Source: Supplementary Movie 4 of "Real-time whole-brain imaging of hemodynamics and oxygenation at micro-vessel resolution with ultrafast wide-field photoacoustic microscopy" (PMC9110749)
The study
The authors build a fast dual-wavelength photoacoustic microscope, which detects ultrasound produced when haemoglobin absorbs laser pulses, and test it on the mouse brain under several physiological challenges.

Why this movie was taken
It is the whole-cortex view of the sodium nitroprusside (SNP) test. SNP is a vasodilator used clinically. An isoflurane-anaesthetised C57BL/6 mouse with a cranial window is imaged for 5 min as baseline, then SNP is infused through a femoral vein catheter over 40 s and imaging continues. No dye is used. Left: vasculature at 532 nm (grey). Right: the same field as a colour map of haemoglobin oxygen saturation (sO2) from 532 and 558 nm; no colour bar is shown. Below: plots of diameter, vessel area and oxygenation (%) against time (0-35 min); the red and green traces are not labelled in the frames (the paper analyses arteries and veins separately). The printed clock counts baseline minutes, then minutes after injection. Scale bar 1 mm.

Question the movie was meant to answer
Do vessel size and blood oxygenation change across the cortex after SNP, and if so when, where and in which vessels?

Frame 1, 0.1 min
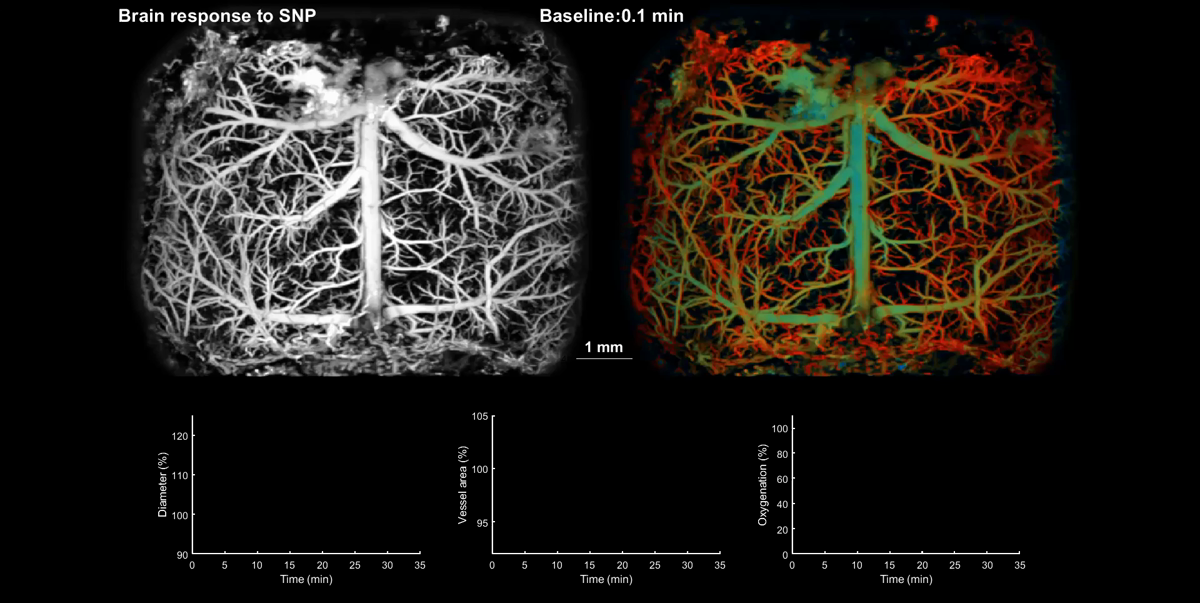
The pial circulation of an anaesthetised mouse cortex is at rest here, 0.1 min into baseline. Arteries branch over both hemispheres and feed penetrating arterioles and capillaries, where neurons and glia extract oxygen. Veins then collect the blood and, near the midline, empty into the superior sagittal sinus. Haemoglobin is the only contrast, so every visible branch contains red cells.

The saturation map already shows the oxygen gradient. The sinus must carry venous blood, so its end of the scale marks low sO2. The large tributaries joining it read close to it, while many fine branches between them lie at the opposite, oxygen-rich end. Many intermediate vessels cannot be assigned to artery or vein from this frame alone, and values in the thinnest ones are probably noisier.

SNP releases nitric oxide, which activates guanylate cyclase in vascular smooth muscle; the resulting cGMP relaxes the wall. Because SNP is given intravenously, it also dilates vessels throughout the body and lowers blood pressure. Cortical vessels may therefore widen while their perfusion falls, leaving venous blood more desaturated, or flow may be preserved by autoregulation. Isoflurane is itself a vasodilator, so the starting tone is probably already reduced. The plots are still empty, so this frame supplies only the spatial reference.

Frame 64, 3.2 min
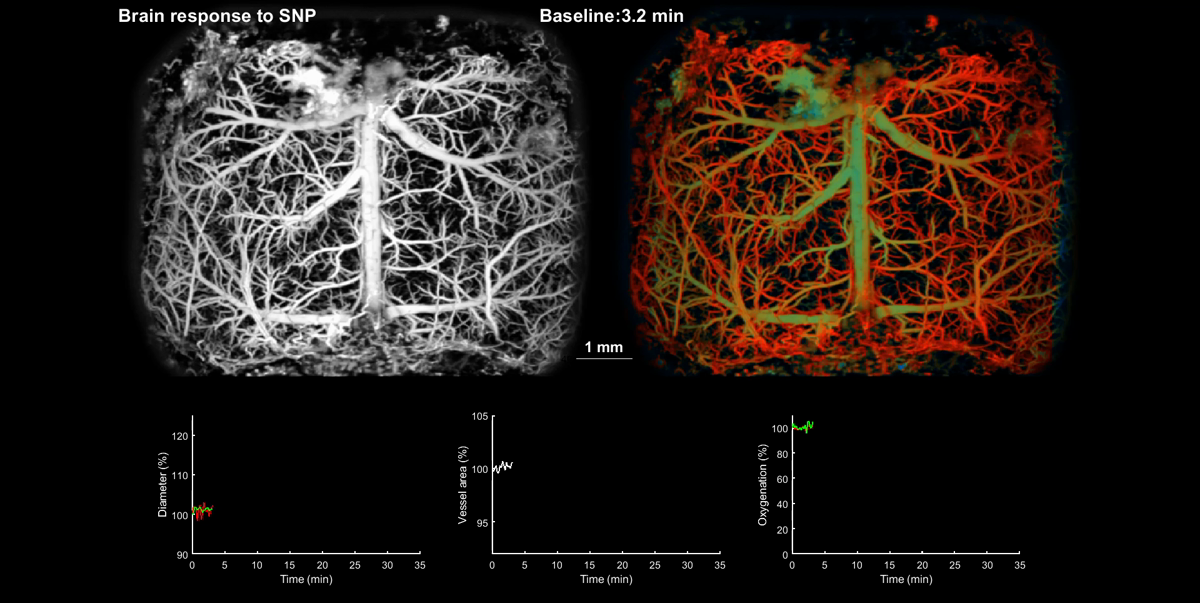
The cortical circulation is holding steady before the drug: vascular tone and blood volume barely move. Diameters stay within a few percent of 100, with one trace noisier than the other, and vessel area stays within about 1%, while the branching pattern is unchanged.

Oxygenation is less quiet. The map swings to lower sO2 twice, at about 1.1 min and more deeply at about 1.9 min, most obviously in the sinus and its large tributaries, then recovers and ends above its starting level at 3.2 min. The plotted values wander only from just under 100 to about 105, and do not dip clearly with the deeper swing. They must be relative to baseline, since venous blood cannot be fully saturated. Slow changes in breathing, anaesthetic depth or flow could raise venous sO2 without altering calibre. However, vessels of all sizes shift together, so drift in the relative energy of the two laser wavelengths is also plausible. Either way, an SNP effect must exceed this wander and last longer than it does.

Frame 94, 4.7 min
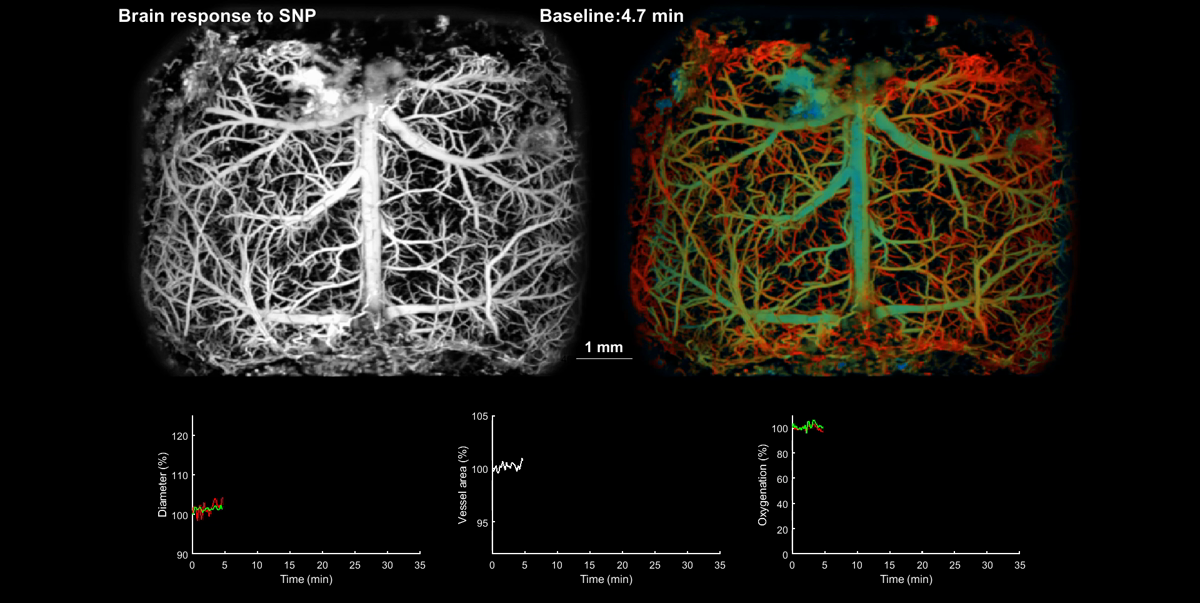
The cortex has not yet received SNP, but its haemoglobin reads less oxygenated again, so the system is still wandering on its own. From 3.2 to about 3.8 min the sinus and its large tributaries slide toward the low-sO2 end. They partly recover by 4.1-4.5 min, then drop again at 4.7 min. Many mid-sized and fine branches follow, although those at the anterior and lateral margins stay oxygen-rich. The higher oxygenation trace falls from about 105 to 101-102, while the other ends near 98.

Vascular tone barely changes: the noisier diameter trace reaches about 104, the other stays near 102, and vessel area is about 101. Slightly shallower breathing under isoflurane could lower arterial and therefore venous sO2, with little dilation. Wavelength-energy drift remains possible, though the uneven shift fits a purely uniform drift less well, unless the colour scale saturates. Because sO2 is already falling before injection, a small early decline afterwards could not be credited to SNP.

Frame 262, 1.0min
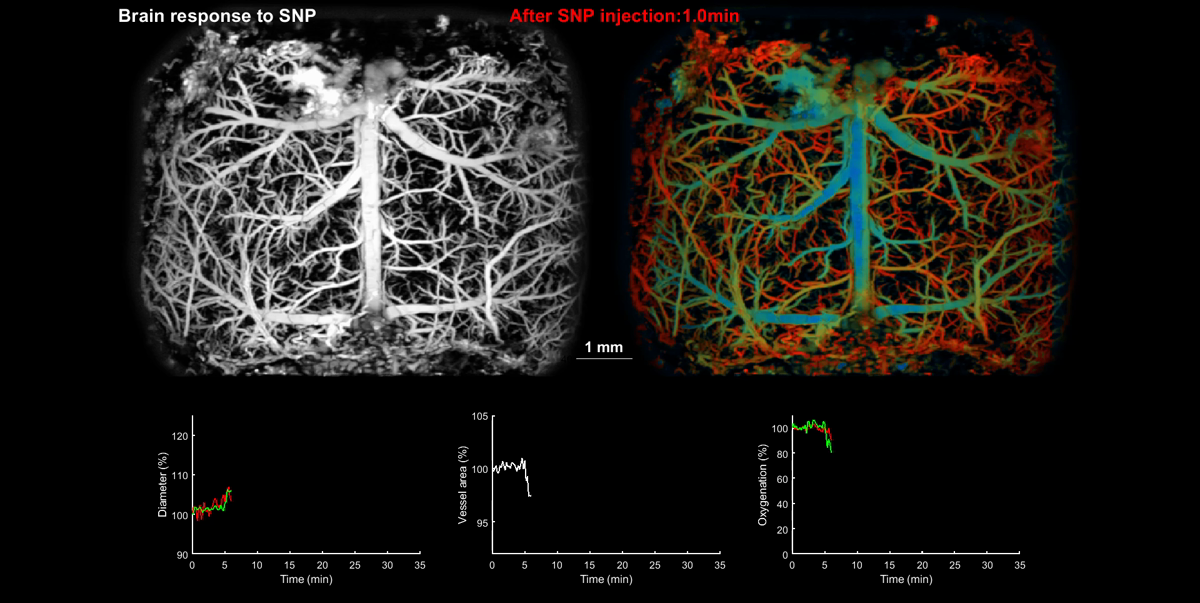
SNP has begun to act: venous blood loses oxygen and vessels widen almost together, while the smallest vessels lose blood signal. Little differs at 0.1 min, but from about 0.2 min, still within the 40 s infusion, the sinus and its large tributaries drop sharply in sO2. They partly recover by 0.7-0.9 min, then fall again by 1.0 min. The lower, probably venous, oxygenation trace falls from 0.2 min to about 82; the other leaves baseline only after about 0.8 min and reaches 92. Many fine branches stay oxygen-rich, making a uniform wavelength drift less likely.

The steadier diameter trace starts to rise at the same time and is near 105-106 by 0.4-0.5 min; the noisier one peaks near 107, then eases to about 103. Across both hemispheres, faint small vessels dim by roughly 5-15% while large ones keep their signal, and vessel area falls to about 97.5. The smallest vessels are therefore probably losing red cells even as larger ones dilate.

This fits systemic vasodilation lowering perfusion pressure: slower flow lets tissue extract more oxygen per red cell. In other mice, SNP briefly lowers cortical flow before it rises (PMC6735377). Pressure and flow are not measured here.

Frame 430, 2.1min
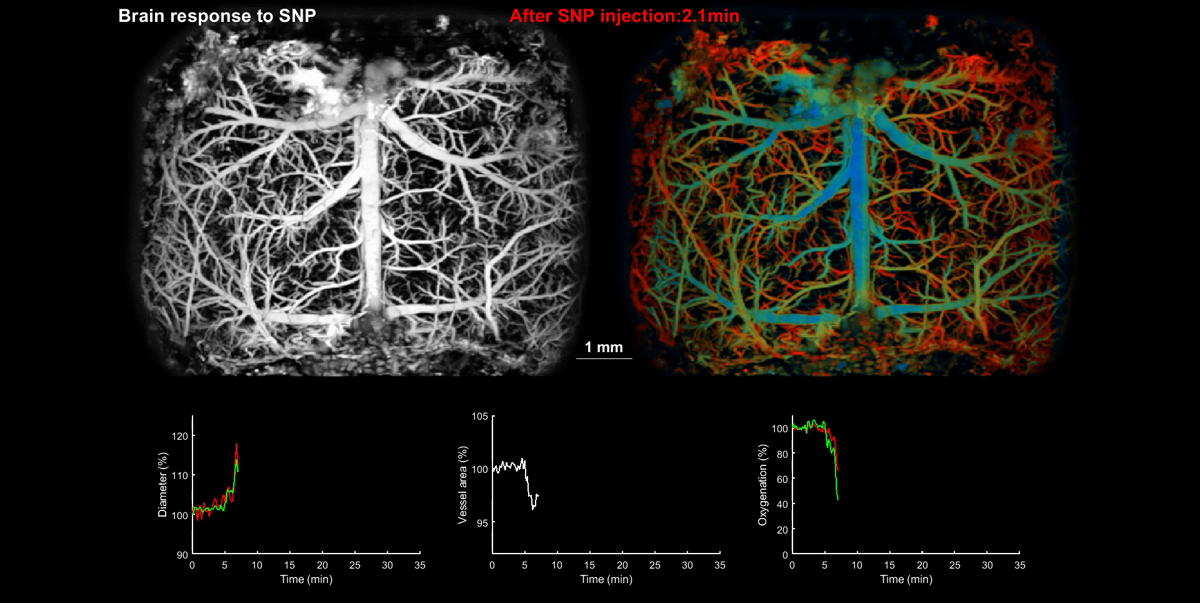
Oxygenation enters a second, faster phase of decline, well after the 40 s infusion ended. The two oxygenation traces collapse to about 43 and 66. In the map, the sinus and large tributaries come close to the low-sO2 extreme at 1.6-1.8 min and mid-sized branches follow, but they partly recover by 2.1 min while the traces keep falling. Differences in vessel selection or processing could explain this, so the plotted drop deserves caution.

The diameter traces, steady near 103-106 until about 1.4 min, climb to about 118 and 114 near 1.9 min and ease by 2.1 min. Averaged over many vessels in the images, however, calibre stays only a few percent above baseline, as in the previous minute, with no second climb. The surge therefore belongs to the vessels chosen for the plots, not to the cortex as a whole. Vessel area bottoms near 96 and regains about 1%; faint small vessels remain dim, so widespread refilling is not evident.

If the higher trace is arterial, blood is arriving less saturated, and slow flow with greater extraction is not a sufficient explanation. Loss of hypoxic pulmonary vasoconstriction, with hypoxia then dilating arterioles, is a guess. Many fine branches still read oxygen-rich, which argues against severe arterial hypoxia.

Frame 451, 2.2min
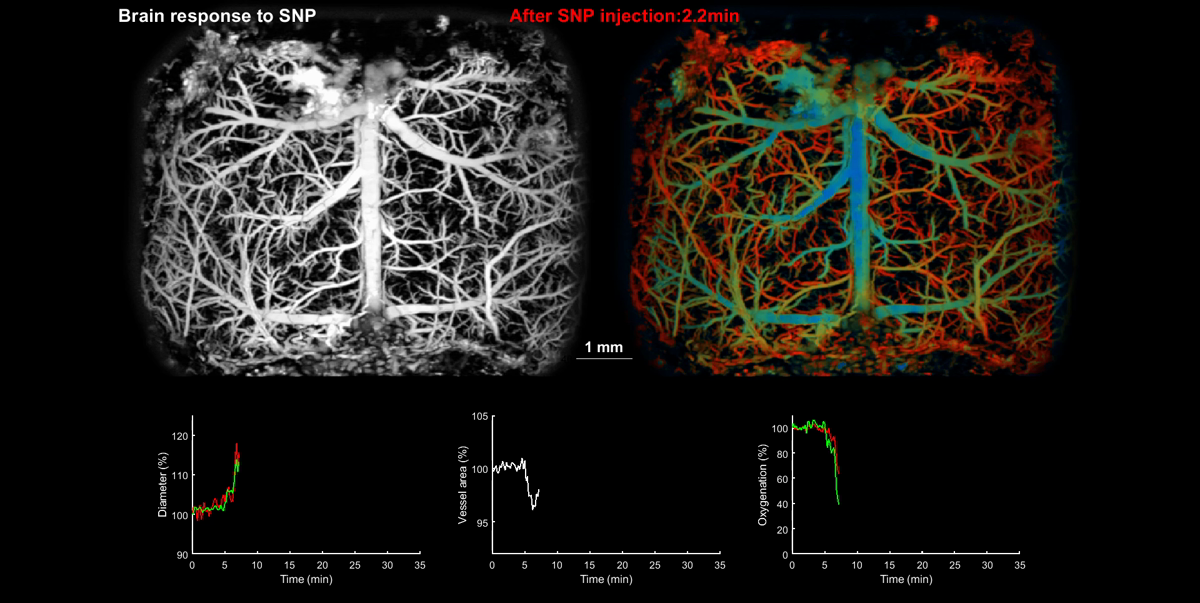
The circulation stays in the dilated, low-oxygen state it reached after SNP, and the decline in measured oxygenation is slowing. Over these few seconds the two oxygenation traces slip only about 3 points further, to roughly 39 and 63. Diameters remain well above baseline, near 111-116, with no clear new trend, so smooth muscle is still relaxed and vessel calibre is no longer climbing steeply.

Vessel area keeps recovering, from about 97.5 to 98. Some small vessels are probably regaining detectable red cells, or dilated larger ones are covering more of the cortex; the unchanged branching pattern cannot separate these.

The map again disagrees with the traces: many fine branches, and parts of the sinus and its tributaries, read slightly more oxygenated. Returning flow could do this, but the shift is within the wander seen at baseline. It therefore does not yet establish reoxygenation, and the mismatch keeps the plotted magnitude uncertain.

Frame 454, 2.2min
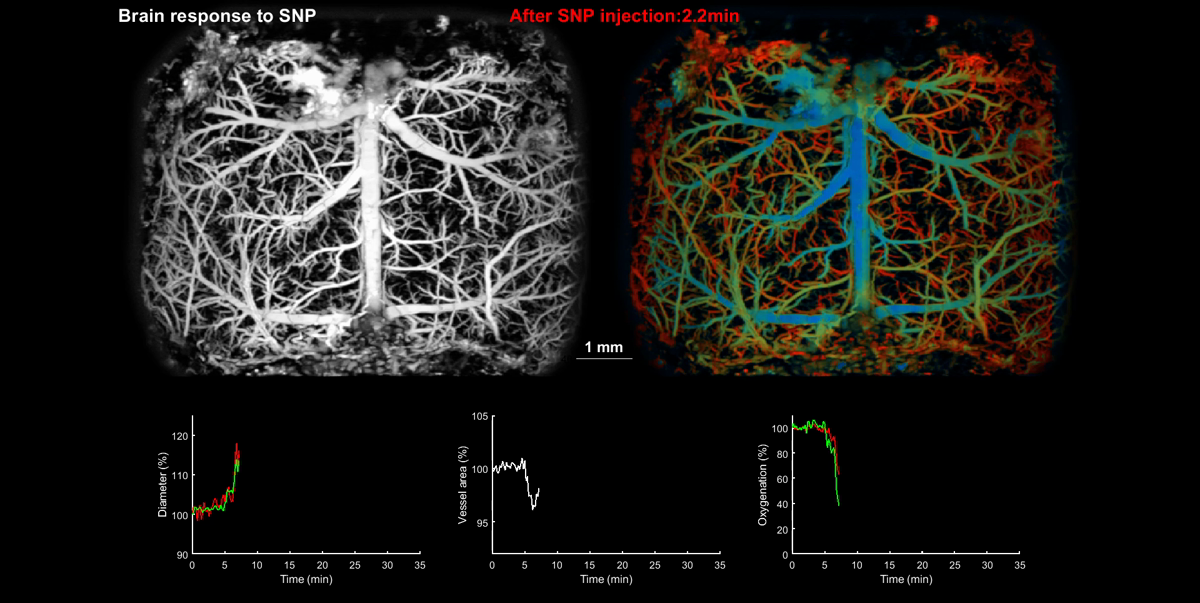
The cortical circulation remains dilated and poorly oxygenated, and the slight reoxygenation I noted a moment ago has not lasted. Within the same 0.1 min of clock time, the sinus and its large tributaries move back toward the low-sO2 end, and many mid-sized and some fine branches shift the same way. The plotted oxygenation barely changes (the lower trace is near 38), so map and traces now at least agree that sO2 is not recovering.

A real fall in arterial saturation could reach the whole cortex within seconds, since blood crosses the brain's microcirculation about that fast. However, a shift this quick and this small, in vessels of every size, is just as likely to be fluctuation in the two-wavelength measurement, so I would not count it as a new vascular event.

Diameter and vessel area hold at about 111-116 and 98, and the 532 nm vessel pattern is unchanged. Smooth muscle therefore shows no further relaxation or constriction here.

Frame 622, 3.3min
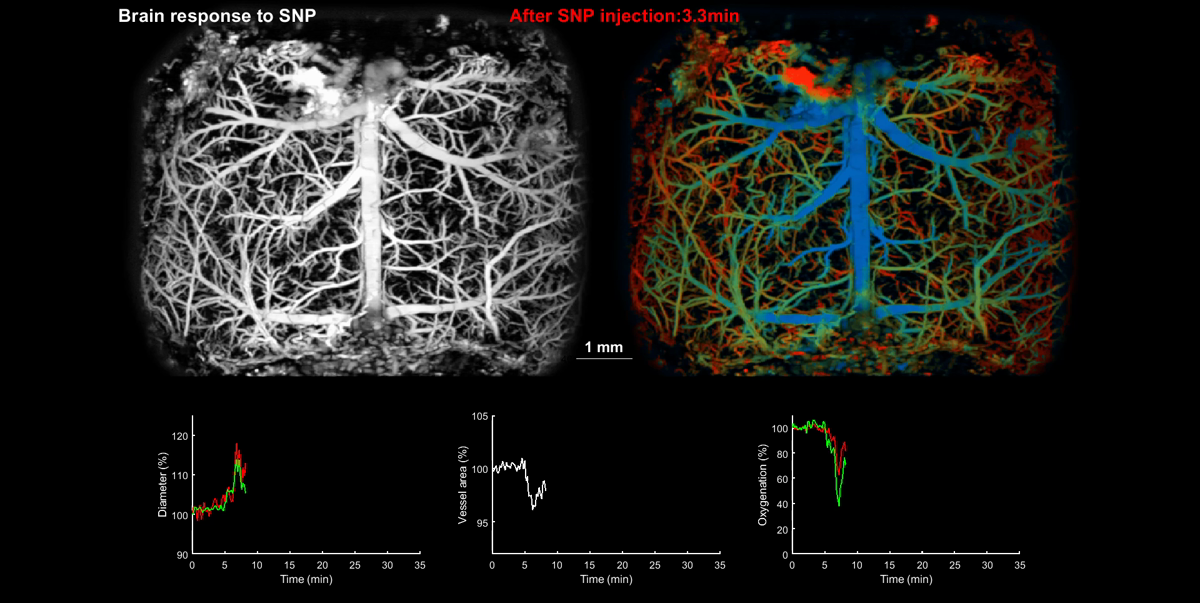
The plotted vessels pass their worst point and begin to recover, but the cortex as a whole does not yet. The lower oxygenation trace climbs from about 38 to 75 and the higher from 63 to 88, both easing slightly by 3.3 min. Diameter falls to about 106 in the steadier trace and 110-112 in the noisier one, still above baseline. Averaged over many vessels, calibre has not fallen: it stays a few percent above baseline. Vessel area fluctuates near 97-99, and faint small vessels brighten to within about 5% of baseline by 3.0-3.3 min, so they are probably refilling with red cells.

SNP is known to clear within minutes. As nitric oxide and cGMP fall, smooth muscle can regain tone, and recovering blood pressure would restore flow first to the small vessels. If hypoxia was adding to dilation, reoxygenation would remove that drive too.

The map contradicts the traces' recovery: the sinus and large tributaries sit at the low extreme from about 2.5 to 3.2 min, and mid-sized and fine branches reach their lowest sO2 at about 2.6 and 3.2 min. They rise only slightly by 3.3 min. The anterior patch's abrupt flip from the low to the high extreme at 2.7 min is more likely a failed sO2 calculation in very strong signal than local reoxygenation.

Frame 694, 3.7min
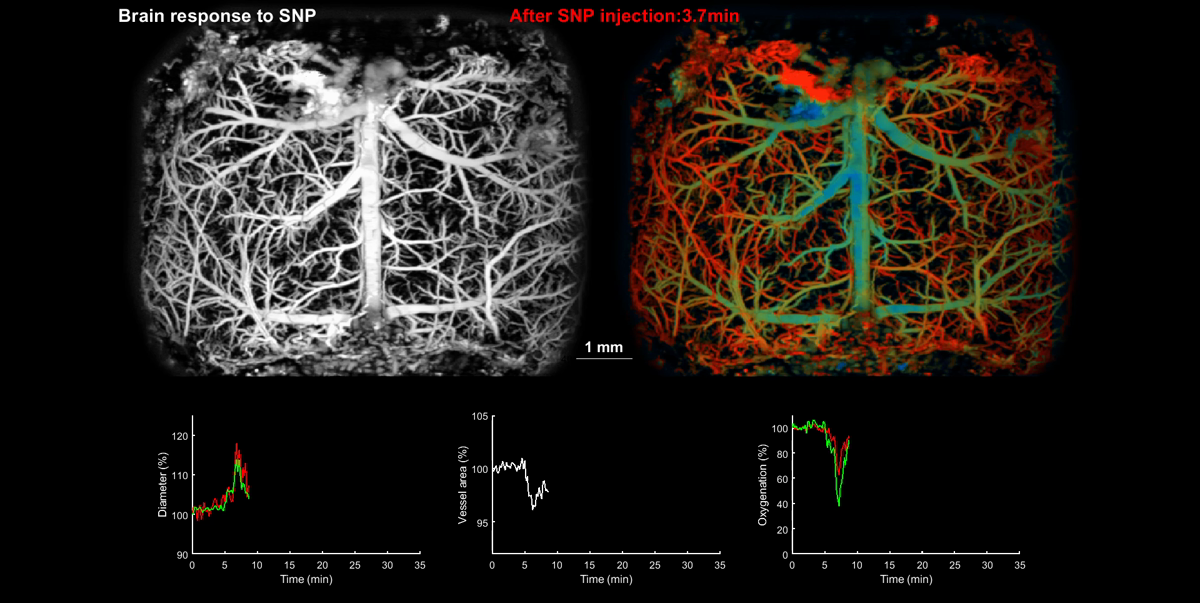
The cortical circulation is now clearly reoxygenating, and the map finally agrees with the traces. Fine branches, especially toward the lateral cortex, shift to higher sO2 by about 3.5 min. The sinus and its large tributaries stay near the low extreme until about 3.6 min, then rise visibly by 3.7 min, with the mid-sinus and the tributary joining it there lagging. The lower oxygenation trace reaches about 90 and the higher about 93, so the gap between them nearly closes.

Better-oxygenated inflow reaching small vessels before the veins that drain them would give this order. Restored flow, with less oxygen extracted per red cell, probably contributes, although a colour scale saturated at its low end could also delay the visible venous change.

Smooth muscle continues to regain tone: the steadier diameter trace falls to about 104 and the noisier one to about 106, and calibre averaged over many vessels now starts to fall too, as expected if nitric oxide signalling is fading. Vessel area stays near 98, so recovery of blood content lags oxygenation, perhaps because small vessels remain underfilled while larger ones narrow.

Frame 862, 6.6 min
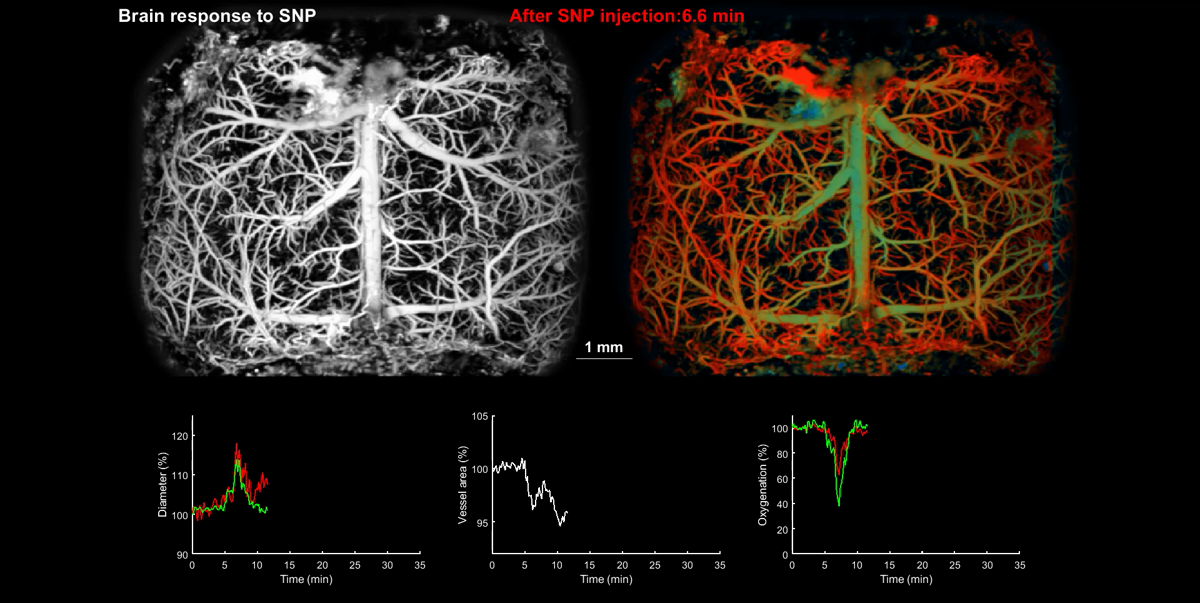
The cortical circulation regains its oxygen and most vessels return close to resting calibre. The sinus and its large tributaries change little until about 4.4 min, fluctuate upward in sO2 from about 5 min, and are clearly more oxygenated by 6.6 min. Both oxygenation traces return to near 100. The one that fell further, probably venous, settles slightly above the other (about 100-103 versus 96-97). Higher flow with less extraction would lift venous sO2 this way, but the offset lies within baseline wander.

That same trace's diameter is back near 101, whereas the other, probably arterial, falls to about 103 and then widens again to 107-110. Averaged over many vessels, venous or oxygen-rich, calibre is back within 1-2% of baseline, so this second widening is confined to the arteries that were plotted, or to noise in measuring them. Autoregulation against low pressure or post-hypoxic hyperaemia could act on selected arteries, but neither can be tested here.

The plotted vessel area drops to a new minimum near 94.7 at about 5.5 min, then regains about 1%. In the images, vessel coverage stays only about 2% below baseline and faint vessels are about 5% dim, both less than in the first two minutes. A renewed loss of red cells is therefore doubtful; signal drift against the plot's detection threshold is as likely.

